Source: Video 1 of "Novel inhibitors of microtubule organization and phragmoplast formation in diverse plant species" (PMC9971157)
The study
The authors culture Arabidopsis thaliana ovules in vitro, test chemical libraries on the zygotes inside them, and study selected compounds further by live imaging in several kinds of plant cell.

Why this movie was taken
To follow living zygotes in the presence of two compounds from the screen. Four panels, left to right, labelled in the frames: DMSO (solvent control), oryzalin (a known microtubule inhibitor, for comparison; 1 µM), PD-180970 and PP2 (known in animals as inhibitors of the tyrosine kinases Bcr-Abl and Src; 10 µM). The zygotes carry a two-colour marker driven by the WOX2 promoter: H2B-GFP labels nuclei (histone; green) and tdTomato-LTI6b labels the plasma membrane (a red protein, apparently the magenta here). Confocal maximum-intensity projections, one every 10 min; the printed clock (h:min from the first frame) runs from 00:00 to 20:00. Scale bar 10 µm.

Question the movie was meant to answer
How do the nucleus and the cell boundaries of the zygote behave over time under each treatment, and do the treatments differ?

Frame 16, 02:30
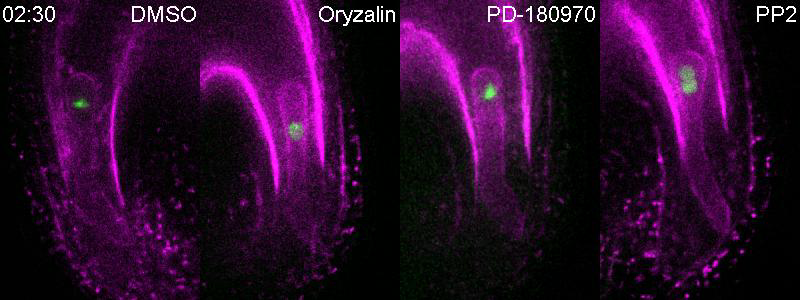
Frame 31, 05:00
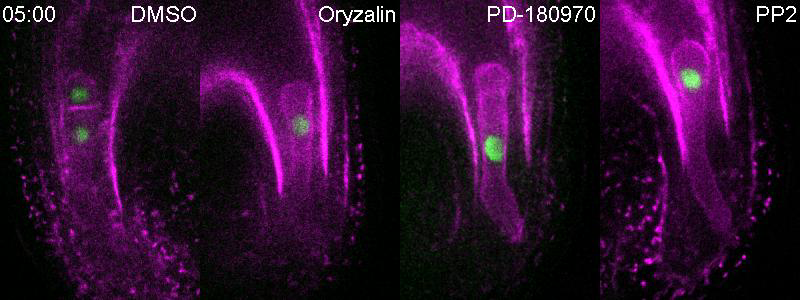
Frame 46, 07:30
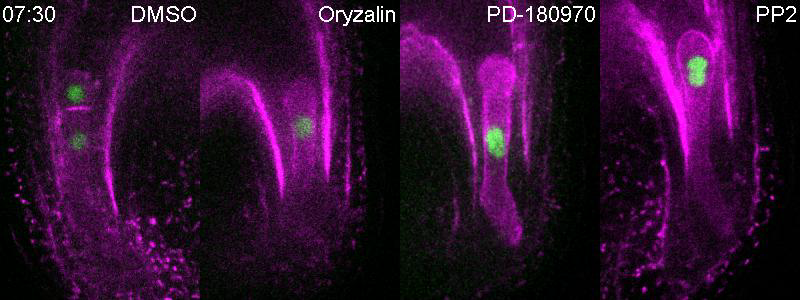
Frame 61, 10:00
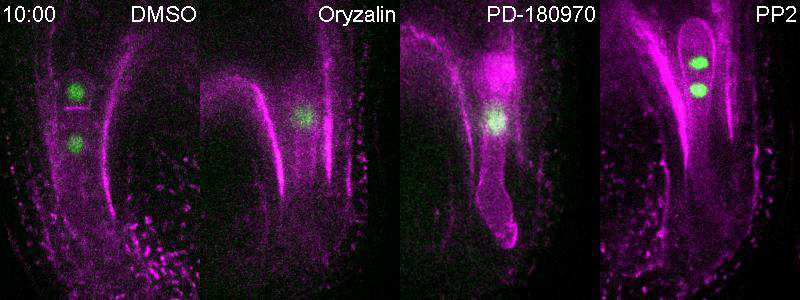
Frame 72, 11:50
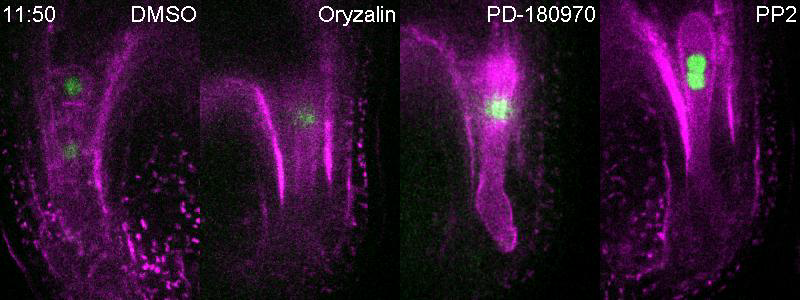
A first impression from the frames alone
PP2 spares chromosome separation twice, yet no partition follows either time. Seen: a transverse plate splits at 00:50 and again at 09:50, but no LTI6b partition appears and the daughter nuclei come into contact both times. DMSO shows a partition about 50 min after its plate. Inference: PP2 hits a step between anaphase and cell plate completion, whereas oryzalin and PD-180970 block separation itself. At this dose, a target specific to the phragmoplast or to membrane delivery is possible; partial microtubule weakening that a spindle tolerates but a phragmoplast does not is the main alternative.

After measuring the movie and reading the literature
PP2 lets chromosomes part but blocks partition
In one plant zygote treated with PP2 the chromosomes separate in two successive rounds but no dividing membrane is seen after either, which the source paper already reports for the first round and explains as loss of the phragmoplast, the structure that builds the partition.

What could not be tested comes first: this movie has no tubulin, z-stack or wall stain, and shows one PP2 zygote. The observation holds for that cell: in 2 of 2 mitoses chromosomes separate and no partition is seen.

A plant cell pulls its chromosomes apart with a spindle and then builds a partition with a second microtubule array, the phragmoplast. In the PP2 zygote a plate forms at 00:30 and splits by 00:50; another forms at 09:40 and splits by 09:50. In DMSO a narrow membrane line appears 50 min after the plate, raising the midline by about 60 grey levels. In PP2 the averaged midline rises by 5 to 17 levels with no narrow peak, although a drawn line of similar strength is recovered. Against this, some single PP2 frames reach 26 to 28, the level of the weakest DMSO frame, and a line of 10 to 20 levels would be missed. Control nuclei move from 7 to 22 µm apart; PP2 nuclei reach about 10 µm, then 13 µm in round 2, and return to contact in projection.

A block between anaphase and the cell plate is supported by other cells. In Video 2, 1 of 1 PP2 zygote makes a spindle but no phragmoplast line, and the DMSO zygote makes one. In BY-2, 3 of 3 readable PP2 cells separate chromosomes that rejoin, and Fig 3C shows microtubules shrinking to a remnant without midzone kinesin-12. First plates last two frames in both zygotes. BY-2 spindles, however, look somewhat longer-lived with PP2, so mild spindle weakening stays possible.

The source paper uses this very cell in Fig 1G, says nuclei separate normally without a cell plate and stay together or fuse, and concludes that PP2 is a specific cytokinesis inhibitor. The direct target is open: the paper favours kinesin-12 phosphorylation, a later paper suggests TIO, and the kinesin-12 double mutant has no reported embryo defect.

What remains is one event in one cell. The figure stops at the second plate; the movie shows it split and fail again, 9 h 10 min after the first plate. The nuclei, merged in projection for hours, show a clear gap just before mitosis and then form one plate. Its area is twice the first at a fixed level but only 1.5 times at half-maximum, so doubling of the genome is inferred. Multinucleate moss cells dividing with a single spindle are already published. The finding is real, ordinary and already explained.

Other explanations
1. Partial microtubule weakening that a spindle tolerates but a phragmoplast does not: about 10%. For: in V3, by eye and with few cells, bright spindles last roughly 80-110 min in 2 PP2 cells and 50-80 min in 2 DMSO cells. Against: in zygotes the first plate lasts 2 frames in both and initial separation is 21 vs 17 px; the paper reports preprophase band, spindle and cortical arrays intact. A dose test on spindles was not possible.
2. Membrane delivery or callose block after a normal phragmoplast: about 3%. For: the membrane marker alone cannot tell. Against: phragmoplast missing in V2 and Fig 3C.
3. Faint or incomplete partition hidden by haze: about 3%. For: lines of amplitude 10-20 would be missed and some PP2 frames score 26-28. Against: no stable narrow line after averaging; nuclei return to contact in both rounds.
4. Focus, bleaching or projection artefact: about 2%. Against: nuclei and cell outline stay visible in both rounds. Projection does leave contact versus overlap undecided.

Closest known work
PMC9971157 (source, opened): same cell, same result and explanation for round 1; does not describe the failure of round 2 in the passages read.
PMC6433463 (opened): moss kinetochore knock-down gives failed phragmoplasts and cytokinesis; 10% and 25% of multinucleate apical cells (n = 43 and 25) divide again with a single spindle; polyploid plants arise. Same sequence; differs in organism, cause and cell type.
PMC4712874 (opened): Arabidopsis embryo mutants with multiple polyploid nuclei; knolle keule zygotes become syncytia.
PMC13323771 (opened): PP2 resembles tio mutants; suggests TIO.
PMC6747500 (opened): kinesin-12 review. PMC7647083 (not opened): endosidin-7, cytokinesis inhibitor.
Left as new: only the second failed round with a shared plate in one Arabidopsis zygote.

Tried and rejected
Integrated green signal as DNA content: rejected, as expression rises and the plate partly saturates. Twofold plate area as proof of doubling: rejected, since half-maximum area rises only 1.5-fold. Reading frames 16-33 as fusion: not supported in this cell, because a clear gap returns in frames 54-57, though a bilobed nucleus that splits is not excluded. Single-frame midline maxima in PP2 (frames 13, 63, 67): no stable narrow line after averaging. Automatic two-peak detection gave false partners in several interphase frames (34 to 57 px); discarded.

